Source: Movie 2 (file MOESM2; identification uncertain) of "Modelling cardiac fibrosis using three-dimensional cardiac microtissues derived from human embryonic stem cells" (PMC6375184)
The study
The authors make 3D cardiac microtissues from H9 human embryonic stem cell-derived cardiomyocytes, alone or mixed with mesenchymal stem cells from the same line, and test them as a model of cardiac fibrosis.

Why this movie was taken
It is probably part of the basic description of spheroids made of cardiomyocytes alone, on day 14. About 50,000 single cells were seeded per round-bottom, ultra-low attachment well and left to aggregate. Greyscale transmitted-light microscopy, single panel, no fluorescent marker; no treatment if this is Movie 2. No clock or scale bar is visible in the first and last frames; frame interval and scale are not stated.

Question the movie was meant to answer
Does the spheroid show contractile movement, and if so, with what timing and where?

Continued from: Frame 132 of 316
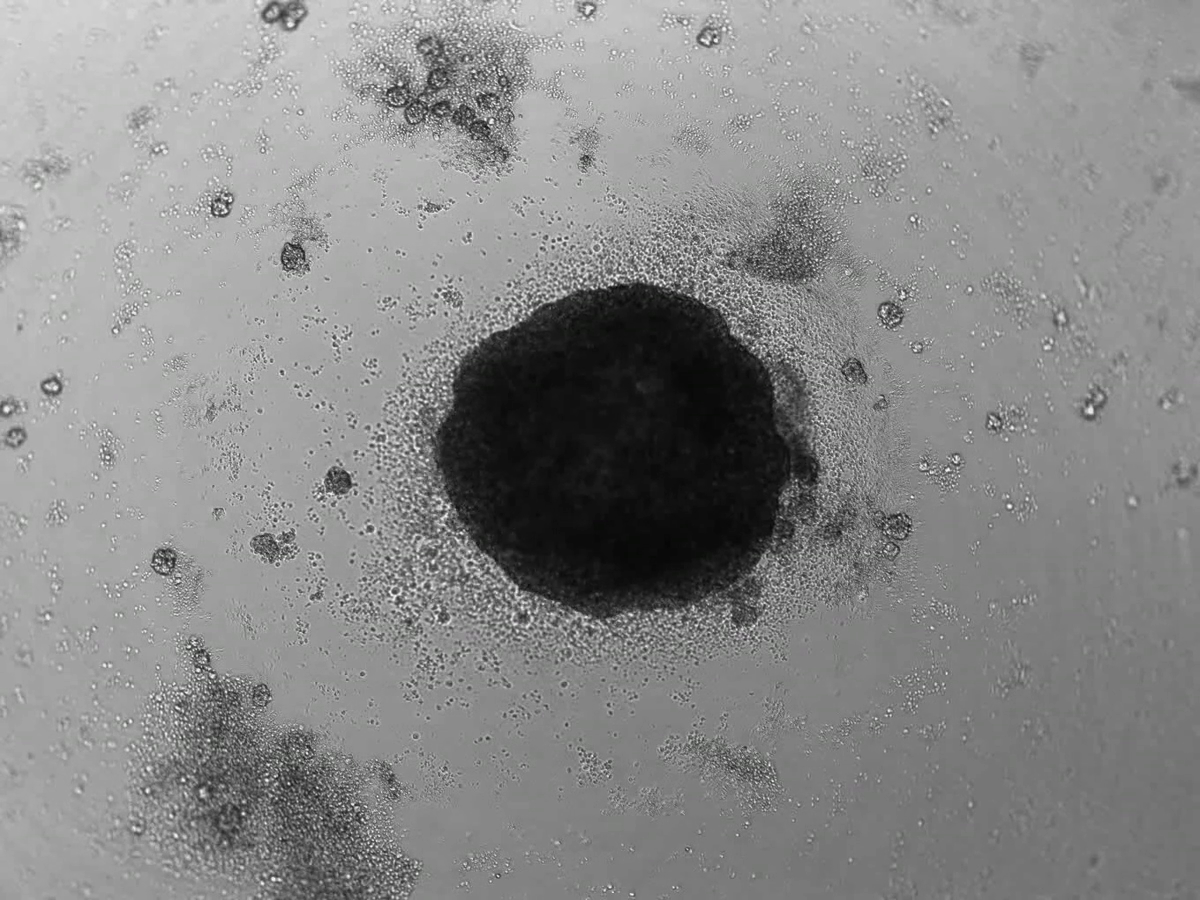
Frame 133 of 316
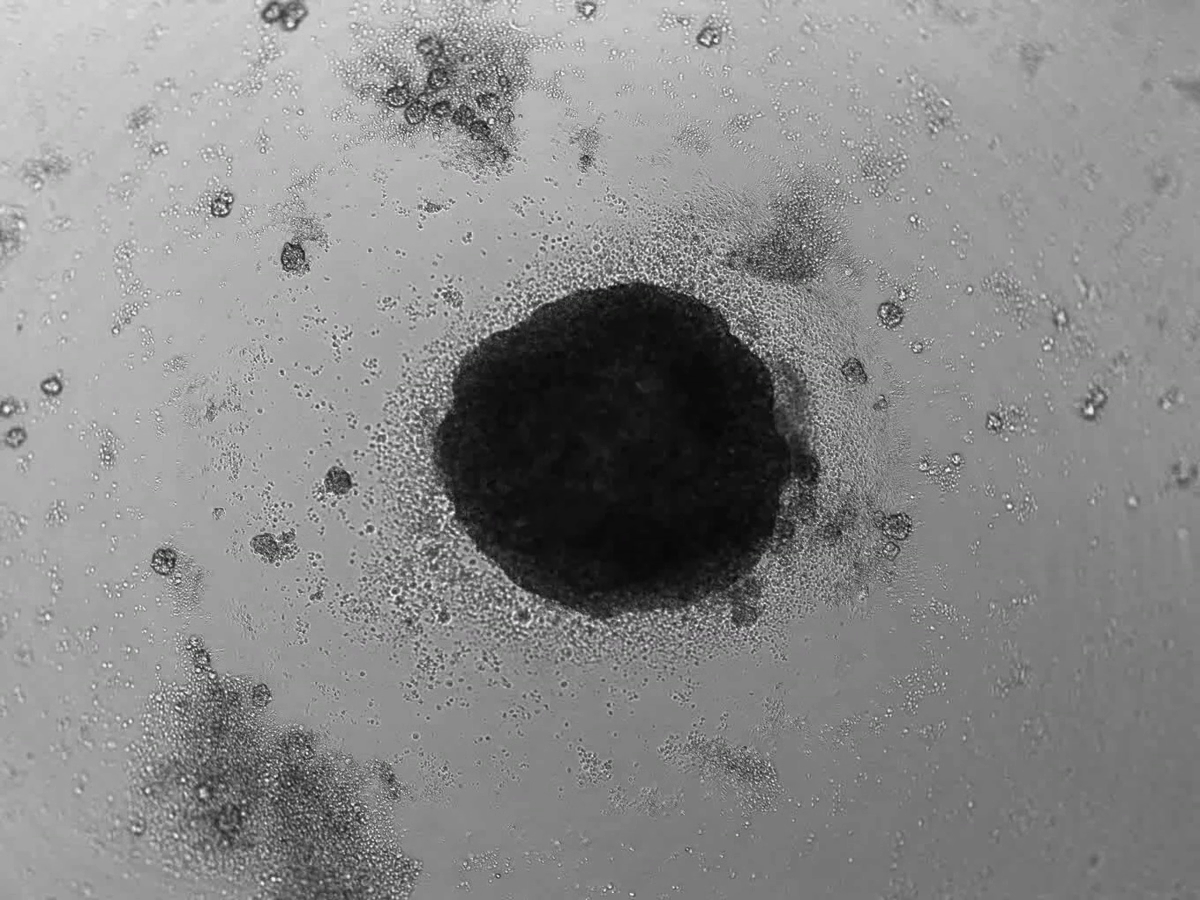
The cardiomyocytes are still building tension in their third beat, so frame 132 caught the upstroke rather than the peak. In this single frame the rim spreads from a little under half to about three-quarters of its usual excursion. The loose cells beside the halo-side flank are pulled further in and the clear patch opens. The distant clusters stay in place, so the tissue itself is deforming.

Calcium is probably rising or already high around the sarcomeres, with more myosin heads binding as the stretch of passive contacts and matrix begins to oppose further shortening. The rim regions and the loose cells change together, in the directions seen in the first two beats, which supports a reproducible, coupled contraction. The crisper interior texture is a video-compression refresh, so it says nothing about activation inside the spheroid.

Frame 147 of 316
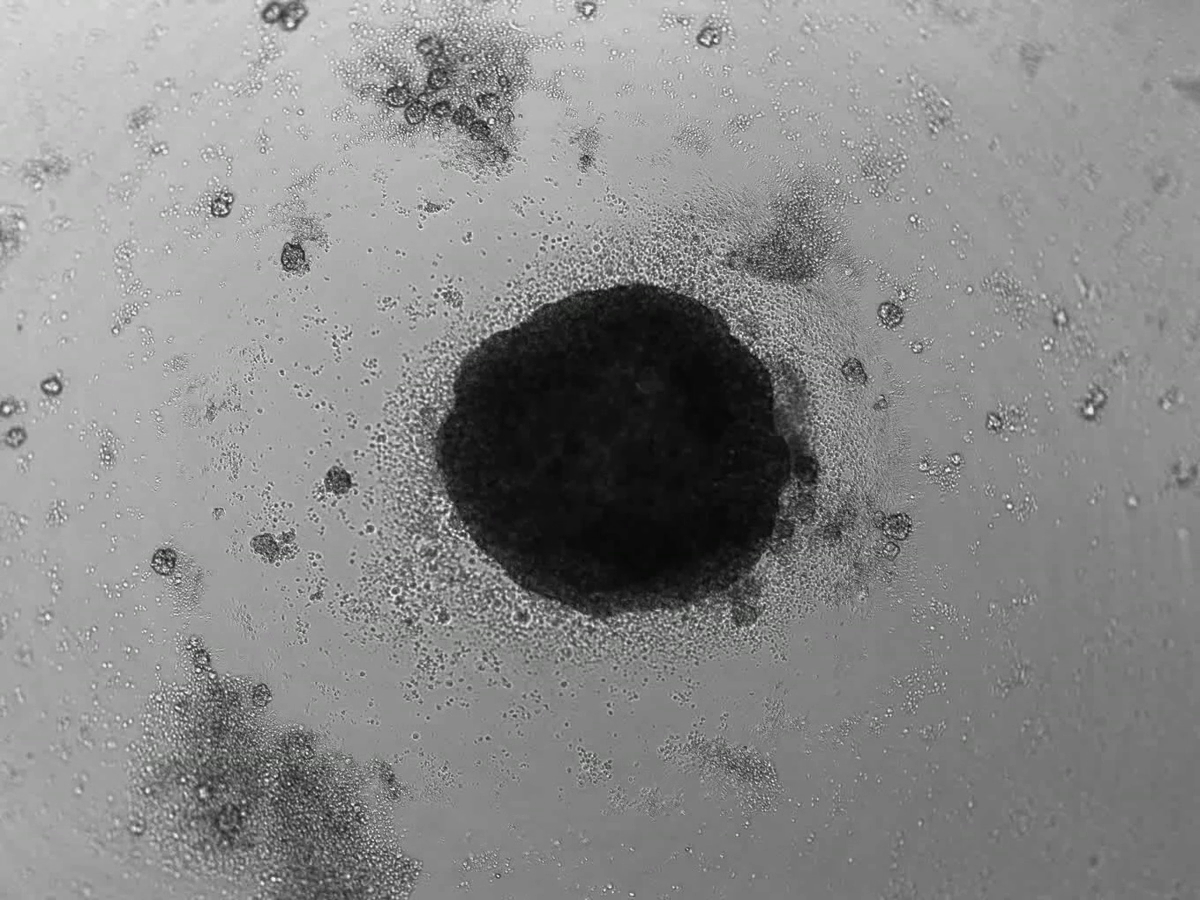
The microtissue has peaked, held and largely relaxed its third contraction, so its cardiomyocytes have repeated the twitch of the earlier beats. The rim is near full widening by about frame 135 and stays there until about frame 143. By frame 145 over a third of the widening has gone and by frame 147 only about a fifth is left. The loose cells beside the halo-side flank trail behind, about halfway back to their resting places.

This third relaxation is half complete 52 frames after the second, as the second was after the first, and the contraction again stays above half its peak for about 12 frames. Steady timing at both onset and release suggests that pacemaker cells fire regularly and that each action potential plateau, and the calcium transient it sustains, ends on a similar schedule. There is no visible sign of a dropped or extra beat so far.

The flank with attached clusters takes part in the beat, spreading outward and carrying the clusters slightly. The shoulder beside the halo-side lobe, away from the halo, moves least, perhaps because muscle there is sparser or differently aligned.

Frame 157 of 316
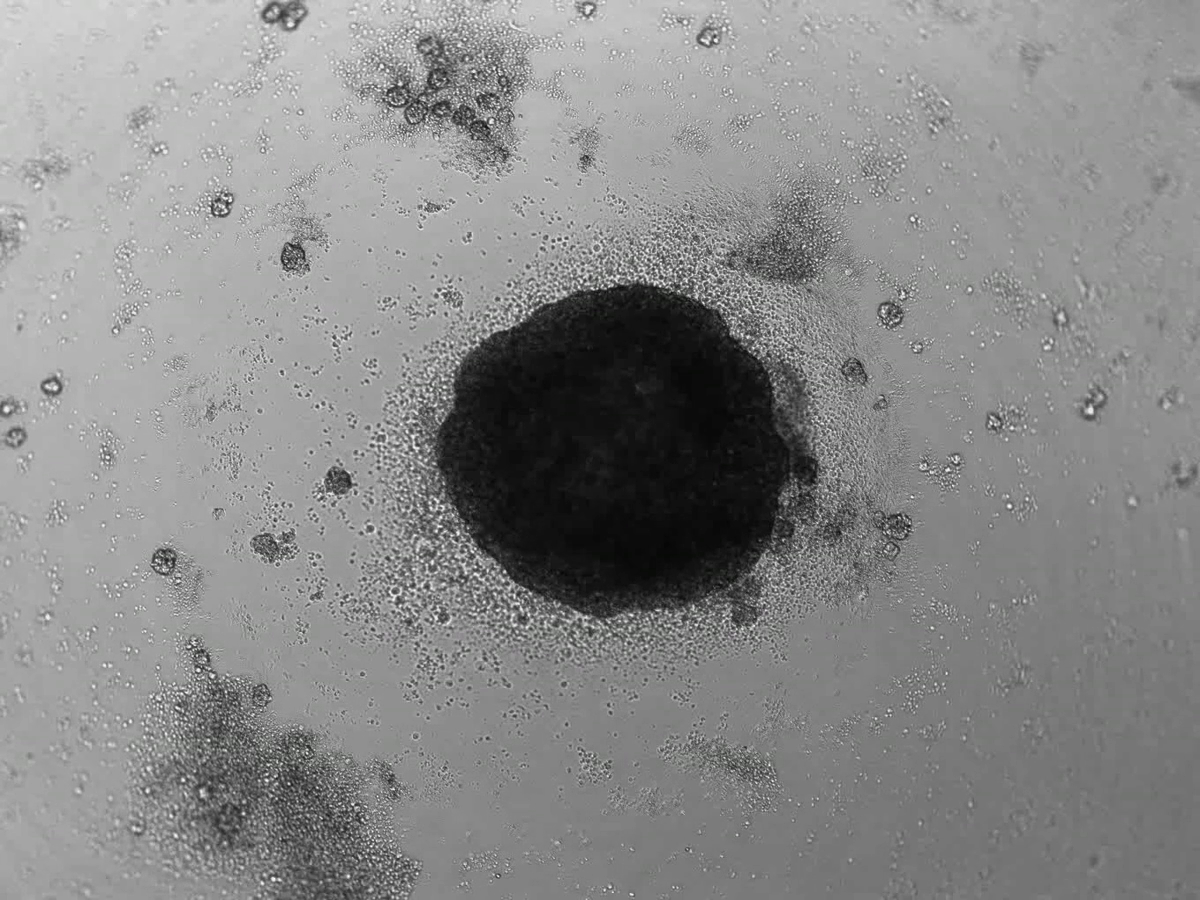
The microtissue has finished relaxing from its third beat and entered diastole, so its cardiomyocytes have again shed the tension they held. The rim is back within a tenth of its resting outline by about frame 152 and barely changes from frame 154 to 157. The loose cells beside the halo-side flank refill the clear patch and are close to their resting places by frame 157.

Most of the rim's recoil takes about eight frames from frame 144, much like the second beat. Calcium removal and passive recoil are therefore probably proceeding at a similar pace each time, with no visible sign of incomplete relaxation or tension building up between beats. The loose cells are displaced and then restored, so the deformation looks reversible for the surroundings as well as for the tissue.

In the quiet phase now starting, the cells probably recover their excitability and calcium stores while pacemaker-like cells drift toward threshold. If the rhythm holds, the next contraction should begin near frame 184, which will test its regularity.

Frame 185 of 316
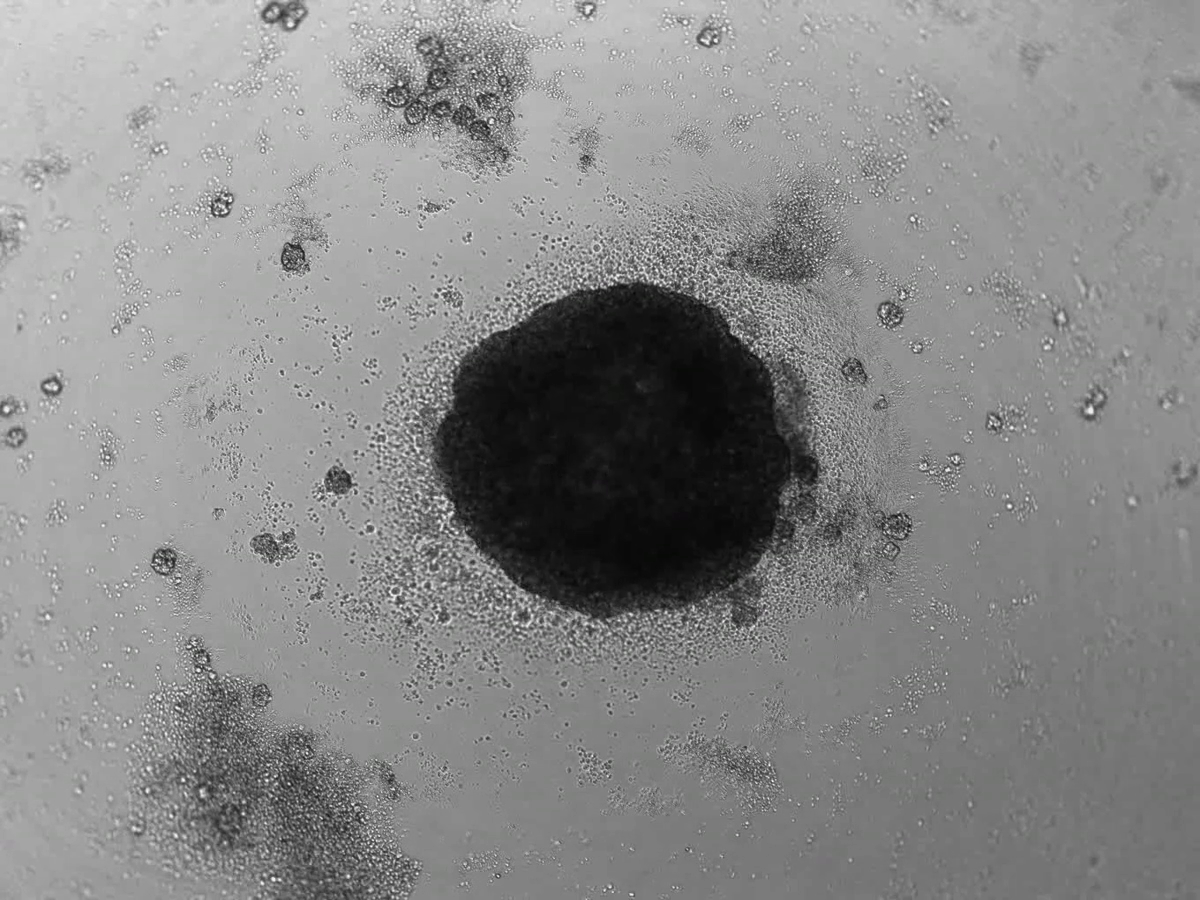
The microtissue has begun its fourth contraction on schedule, so the prediction of an onset near frame 184 holds. The rim stayed at its diastolic shape through frame 183, with no intermediate local twitch visible. By frame 185 it has spread outward to a little over half its usual excursion, and the loose cells beside the halo-side flank are again being drawn in.

This onset follows the third by 52 frames, like the two intervals before it, which strengthens the case for a steady pacemaker far more than any single interval could. The regularity suggests that the net inward current driving diastolic depolarisation returns cells to threshold at a similar rate each time, and that their recovered sodium and calcium channels then fire a full action potential.

The quiet rim suggests no large out-of-phase contraction during diastole, but small or deep ones would be hidden. Whether frame 185 is upstroke or peak needs the next frames.

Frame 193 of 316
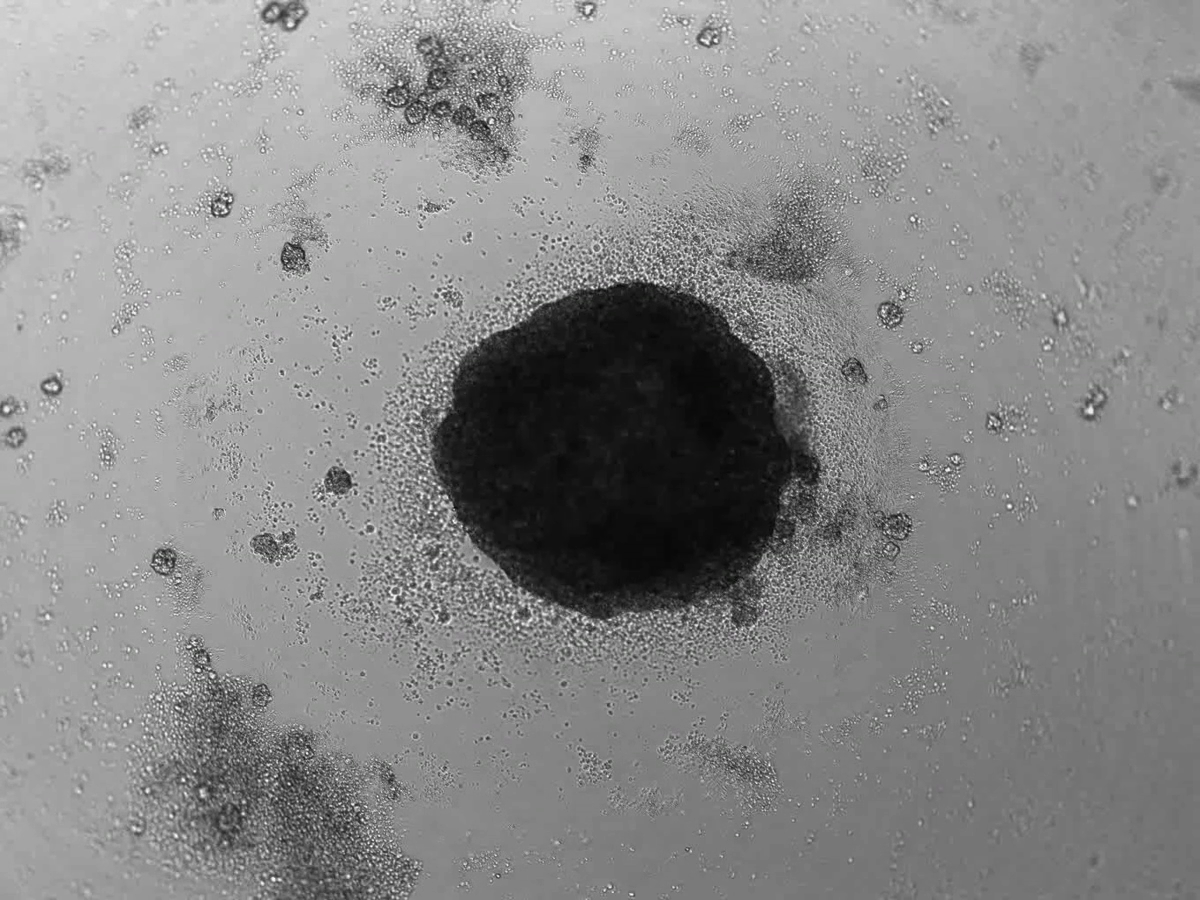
The cardiomyocytes have completed the upstroke of their fourth beat and are holding tension, so frame 185 caught mid-shortening rather than the peak. The rim spreads from a little over half to nearly its full widening by about frame 188. From then to frame 193 it stays nearly fixed, with the loose cells beside the halo-side flank held inward, the clear patch open, and no general release.

Contractile force is probably now balanced by stretched cells, contacts and matrix, while calcium remains high enough to keep myosin cross-bridges cycling. A stable outline therefore need not mean inactive muscle. The hold is not uniform: the top edge eases slightly while the cluster-side rim stays spread, as in earlier beats, so regions may differ in how long they keep force or in how they are stretched by their neighbours.

Earlier releases were half complete near frames 41, 93 and 145. If the action potential and calcium transient again last as long, the same point should come near frame 197.

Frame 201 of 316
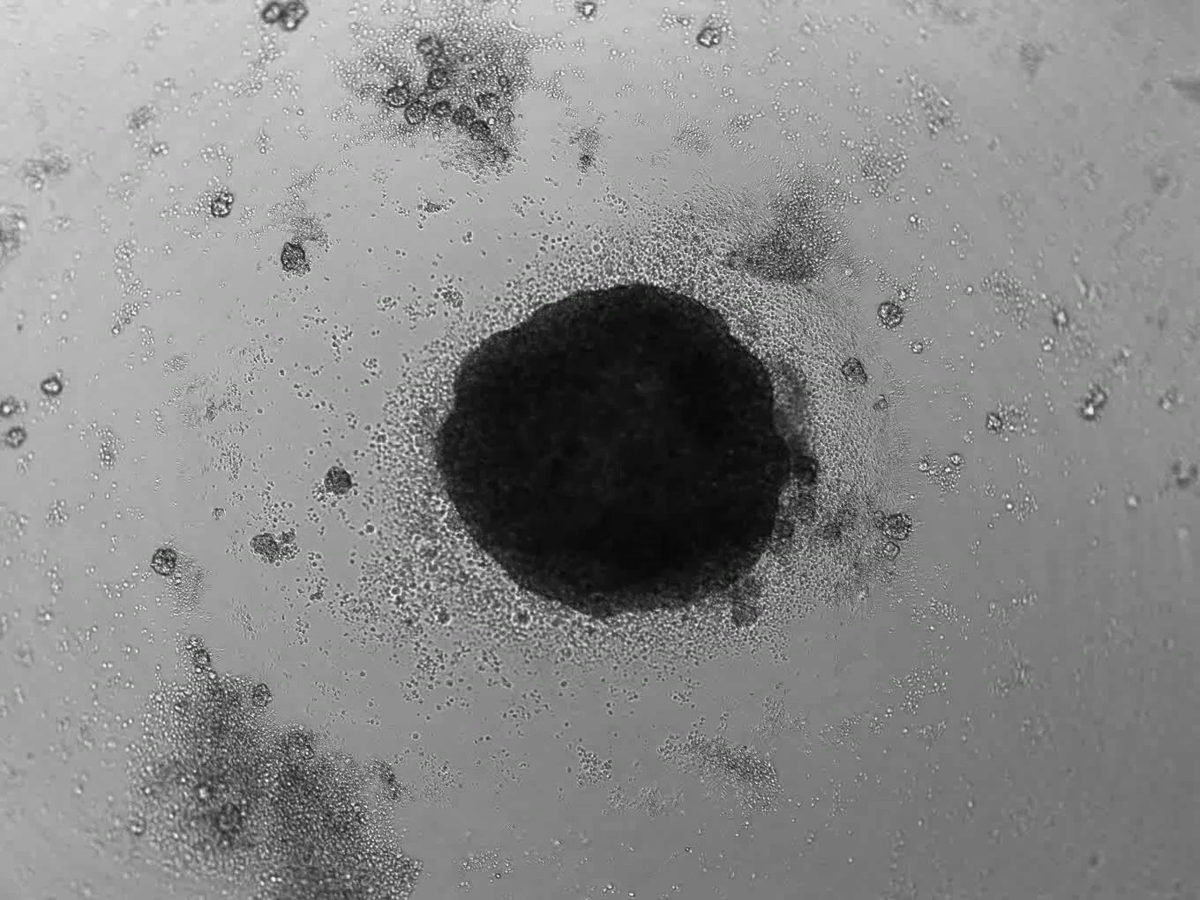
The microtissue is relaxing from its fourth beat on schedule, so the prediction of half-release near frame 197 holds. The cardiomyocytes keep the widened outline until about frame 195. The rim then draws in quickly, losing more than two-thirds of its widening by frame 198 and over four-fifths by frame 201. The loose cells beside the halo-side flank are still about a third displaced as they slide back out from beneath the overhang.

This release follows the third by about 52 frames. The contraction again stays above half its peak for about 12 frames, and from onset to nearly full recovery the tissue is occupied for about a third of each cycle. The repeatable ending suggests that repolarisation is as regular as triggering. Probably L-type calcium channels inactivate while potassium currents such as IKr (hERG) grow, ending the plateau so that calcium removal can outpace entry. The movie shows only mechanics, so slow calcium handling could equally set the length of the hold.

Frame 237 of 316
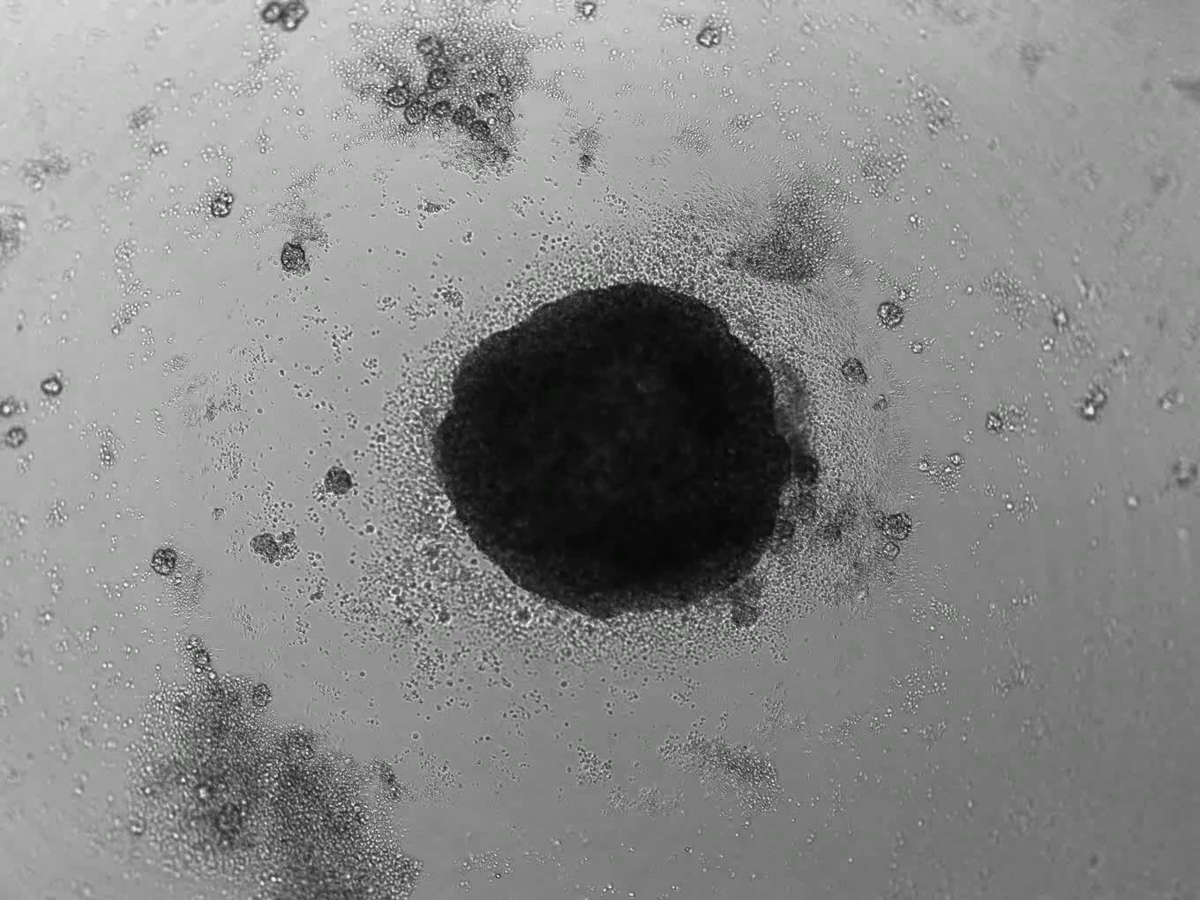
The microtissue has finished its fourth relaxation, rested, and begun a fifth contraction, so its cardiomyocytes keep their rhythm. The rim settles by about frame 207 and then stays essentially unchanged through frame 234. By frame 237 it has spread outward to about three-quarters of its usual excursion, and the loose cells beside the halo-side flank are drawn in as before; a later frame must show the peak.

The onset comes 51 to 52 frames after the fourth, and four intervals average about 52 frames. No beat is visibly skipped or added, so the dominant pacemaker probably captures its neighbours each cycle. The loose surroundings keep changing slowly from beat to beat, so the regularity belongs to the tissue and is not a short clip repeated. Probably L-type calcium and funny (HCN) currents bring these cells back to threshold. The full return to the resting shape also suggests that calcium removal keeps pace with release, leaving no visible build-up of diastolic tension.

